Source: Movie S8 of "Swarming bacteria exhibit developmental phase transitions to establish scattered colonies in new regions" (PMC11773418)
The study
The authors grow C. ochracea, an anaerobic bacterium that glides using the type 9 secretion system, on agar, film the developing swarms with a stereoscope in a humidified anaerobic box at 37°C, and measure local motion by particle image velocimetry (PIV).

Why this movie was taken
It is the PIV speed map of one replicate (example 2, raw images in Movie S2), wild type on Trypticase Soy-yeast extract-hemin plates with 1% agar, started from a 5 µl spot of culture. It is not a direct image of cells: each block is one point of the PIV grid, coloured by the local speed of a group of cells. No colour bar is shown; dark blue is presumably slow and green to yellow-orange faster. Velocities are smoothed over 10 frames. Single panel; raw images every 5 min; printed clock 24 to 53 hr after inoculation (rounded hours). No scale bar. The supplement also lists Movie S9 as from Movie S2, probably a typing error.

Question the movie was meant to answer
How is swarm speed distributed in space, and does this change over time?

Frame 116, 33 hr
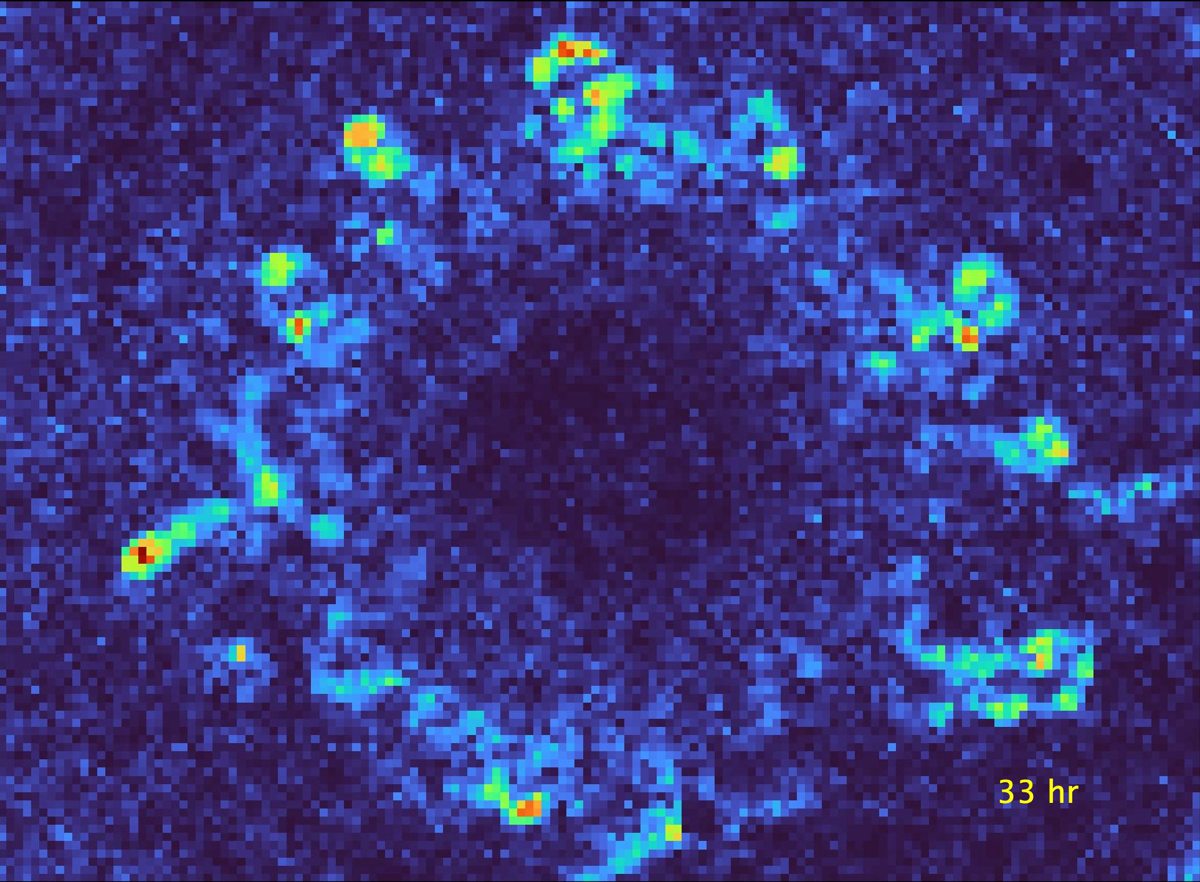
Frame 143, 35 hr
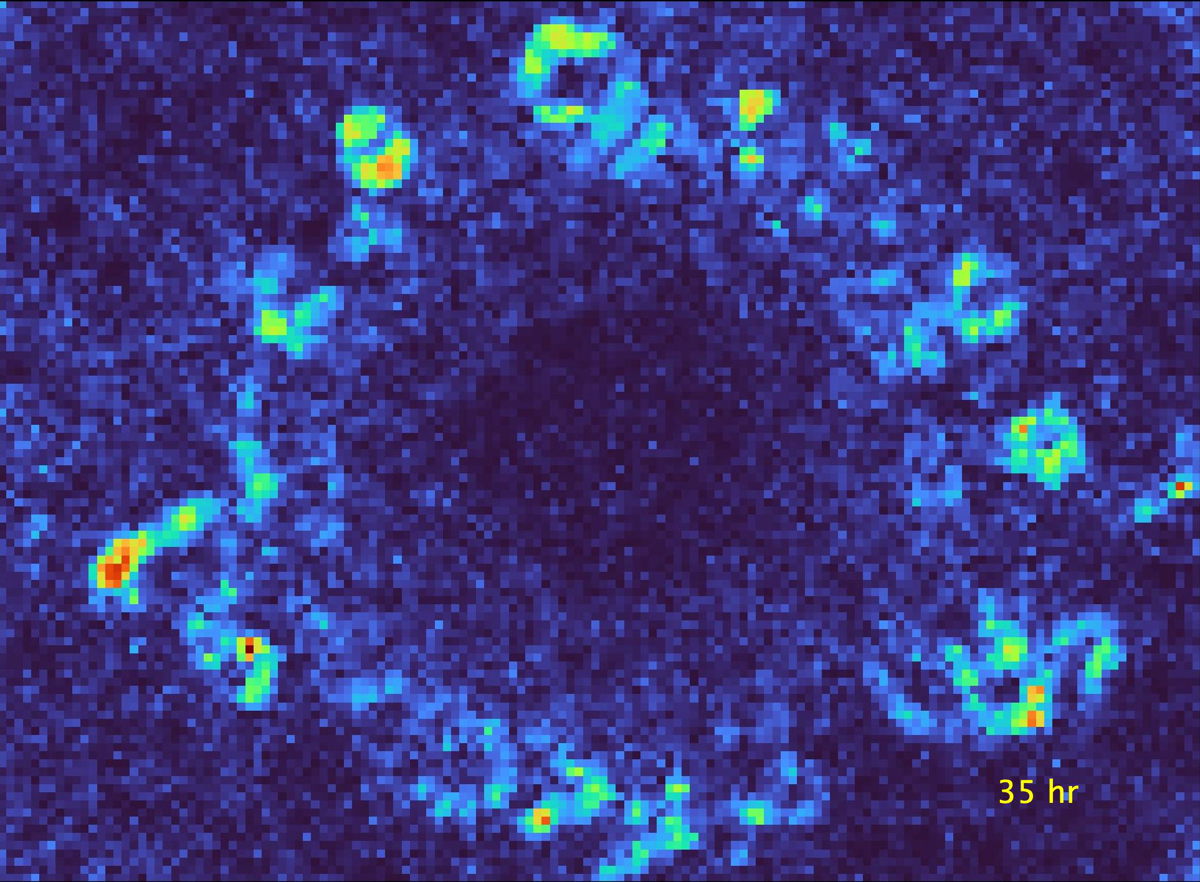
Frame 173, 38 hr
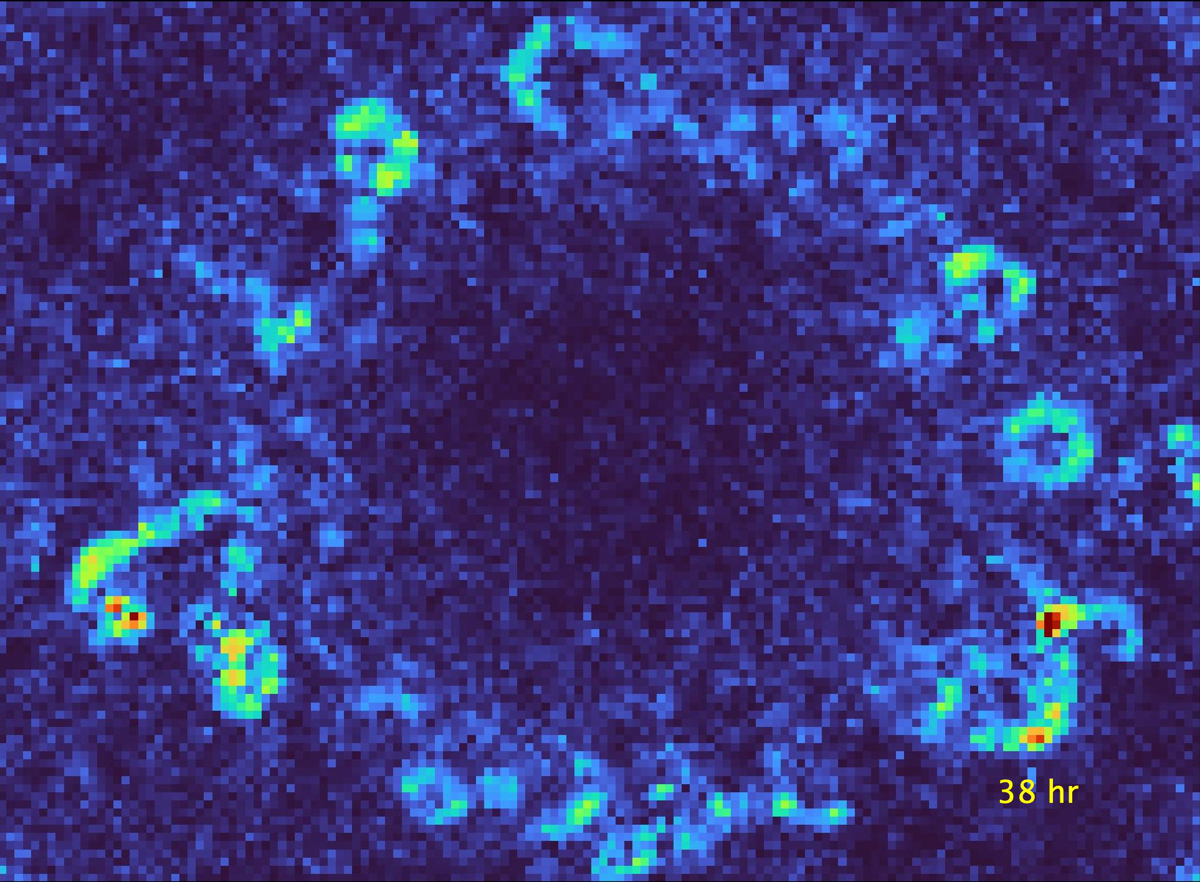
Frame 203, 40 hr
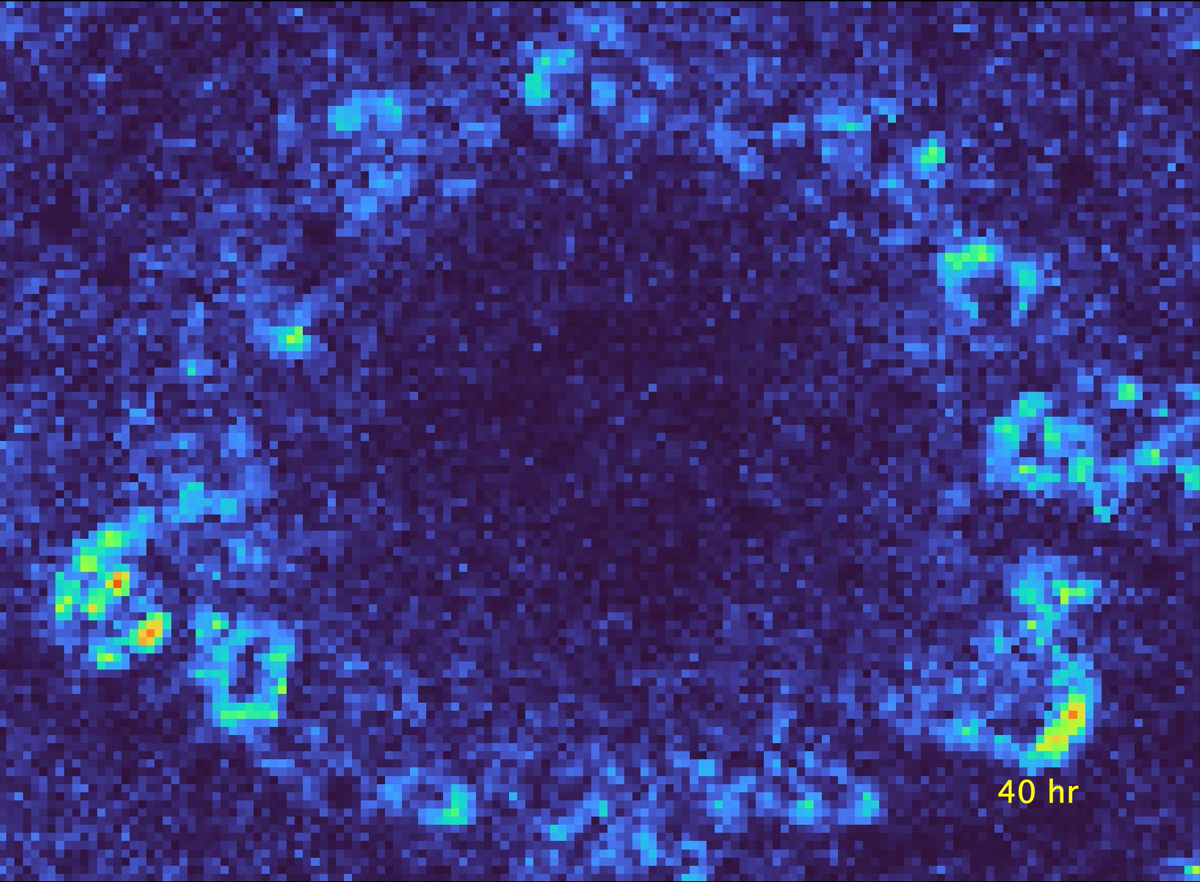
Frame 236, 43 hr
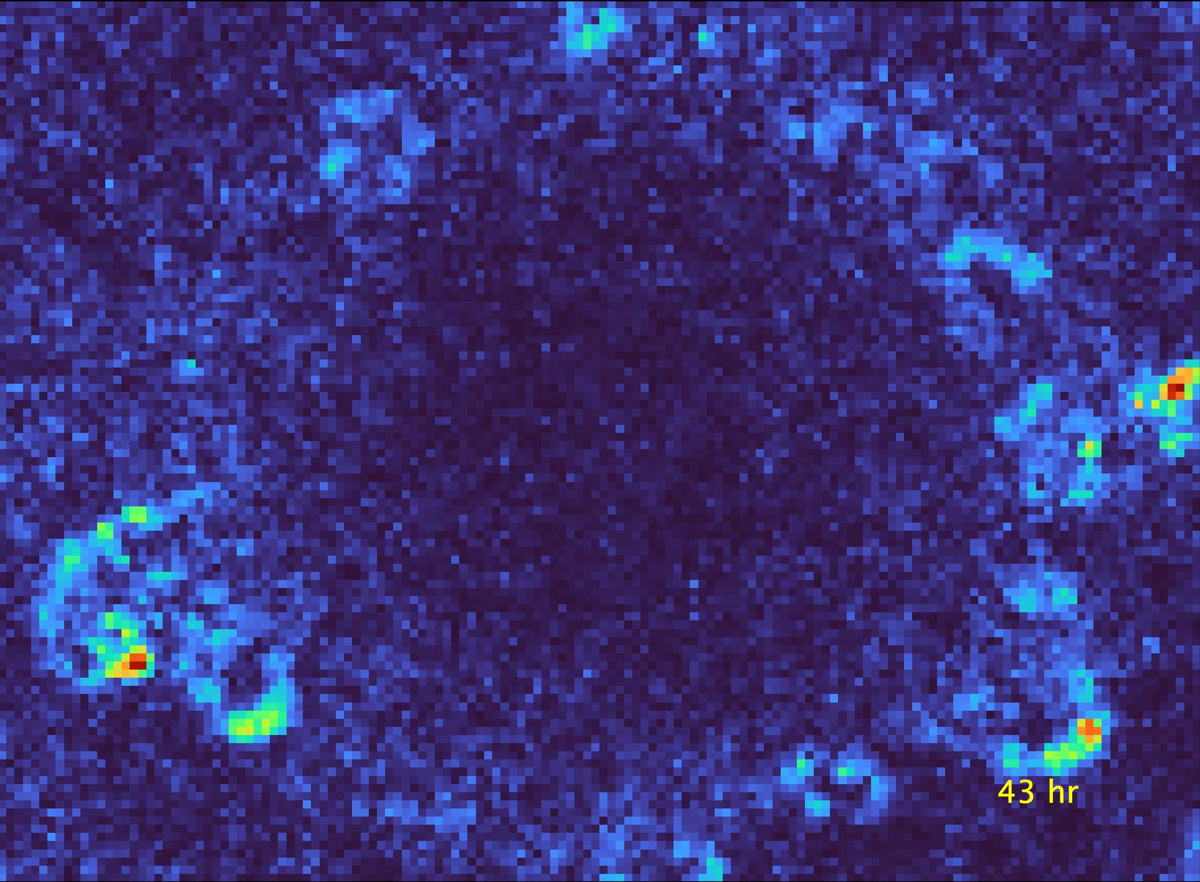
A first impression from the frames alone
A very fast three-armed junction stays almost in place for about 2.5 hours, then collapses. Seen: the junction reaches the top of the speed scale around frames 165-185, yet its position hardly changes from about frame 154 to 185. The opposite projection's tip, at similar apparent speed (about frames 93-134), shifted clearly farther over a comparable time. The notes matched sweep to measured speed for that tip, not for this junction. Inference: cells may stream through a fixed point, successive bands may leave a dense mass, or two crossing bands may give a high apparent speed at their intersection. Three bands meeting might also mark a trefoil-like defect in cell alignment, but a speed map shows no orientation. The comparison assumes a fixed colour scale.

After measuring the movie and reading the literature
"Stuck" fast spot is an ordinary advancing wave
A spot on a bacterial speed map that seemed to race while staying in place lies, in the raw film, on one thin swarm front that creeps steadily outward at least as far as its displayed speed requires; why the map then fades it so strongly is not explained.

Two things come first. The test of my own explanation for the fading failed, and everything about the junction rests on one event in one swarm.

Capnocytophaga ochracea spreads over agar as thin curved fronts that leave dense microcolonies behind. The first reader saw a three-armed junction at top speed that hardly moved for 2.5 hours and then collapsed.

The hot spot is real: index 250-255 (clipped) around frames 155-164 and 173-185, a dip between, and 126 by frame 200, on an apparently fixed scale. "Fast yet stationary" does not hold. In the raw movie one arc lies under the spot and advances up and left, at 0.599 +- 0.004 px per frame, like the loop below it at 0.611. It travels 18 px between frames 154 and 185, with negligible drift. From the Fig. S5 scale bar I infer about 3.7 um/min, above that figure's 2.5 um/min colour limit. So it moves at least as far as its displayed speed predicts, the reader's own refutation test.

The left-hand tip was a misleading comparison. It slides 1.42 px/frame along its band, but in two of two kymographs the band advances at 0.45 and 0.63 px/frame. Slow hot spots are not unusual: 5 of 6 in S7 and 10 of 25 in S9 drift at most 0.10 blocks per frame, although the junction (0.062) is at the slow end.

Crossing bands are unlikely: the authors' vectors form one outward fan and another flow method finds the same patch. The third arm is weak in the map and unresolved in raw images. Cell alignment cannot be tested.

The fading is not explained. The index falls at least 44%, the front slows 14%, and contrast is unchanged. Measuring along the moving front gives the same fall. A neighbouring blob brightens, but removing static signal in my own phase PIV did not rescue the fall, and that PIV fell only 13%. The map also shows the junction brighter than the equally fast loop. My PIV under-reads known motion and faint lines, so these speeds depend on image contrast.

The paper describes such waves and their merging and plots this sector at 36 h. C. gingivalis swarms similarly spread more slowly than they circle. What remains is an unexplained readout detail on an ordinary front, and a caution against reading these heat maps as speed histories without raw kymographs.

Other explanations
1) Cells streaming through a fixed point: against, the pattern advances linearly. Cell-level flow within the front cannot be seen. About 3% for a truly fixed junction.
2) Crossing bands or mismatched vectors: against, coherent fan and reproduction by optical flow. For, the unexplained excess brightness of the junction over the loop. About 7%.
3) Trefoil-like defect: needs orientation imaging, which cannot be run here; third arm weak, one-sided outward flow. About 2%.
4) Display rescaling or drift: rejected.
5) Bands leaving a dense mass: a static blob does brighten beside the front (35.5 to 45.0 grey levels, f168-198), but the hotspot follows the front. The blob as cause of the fading came out against.

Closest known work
PMC11773418 (source, opened; nearest): same wave fronts, merging and outward fans. Left as new: only the unexplained brightness and fading of one spot in the PIV readout, not a biological result.
PMC10434198 (opened): C. gingivalis swarms circle, with new circles propagating from the edge; about 20 um/min vortexing, about 6.36 um/min calculated linear speed. Same: pattern slower than cells. Differs: species, scale, no junction.
PMC11135144 (opened): -1/2 defects in B. subtilis swarms, about 10 um and 1 s. Differs greatly in scale; orientation was measured there, not here.
PMC7807042 (abstract opening only): F. johnsoniae colony spreading; no match seen.

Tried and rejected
Colour rescaling and drift: rejected. Crossing-band mismatch: made unlikely. Band contrast as cause of fading: rejected. Static-blob pull on PIV: not supported. Fixed-box measuring error: rejected.
Against my reading: index and front slope correlate (r=0.84), so some fading is real slowing; my PIV correlates with the movie index (r=0.73) but falls only 13%; junction reads brighter than the equally fast loop; in S9, 15 of 25 hotspots drift faster than 0.10 blocks/frame. The second kymograph line (110 degrees) was less steady, 0.45-0.65 px/frame.
Failures: first left-arm and top-ring kymographs were misplaced (left arm redone in a check, top ring not). S8-to-S2 time registration was inconclusive, so alignment rests on the clocks. S9 tracking crashed once, rerun in checks.
Not possible: unsmoothed original PIV data, single-cell imaging.

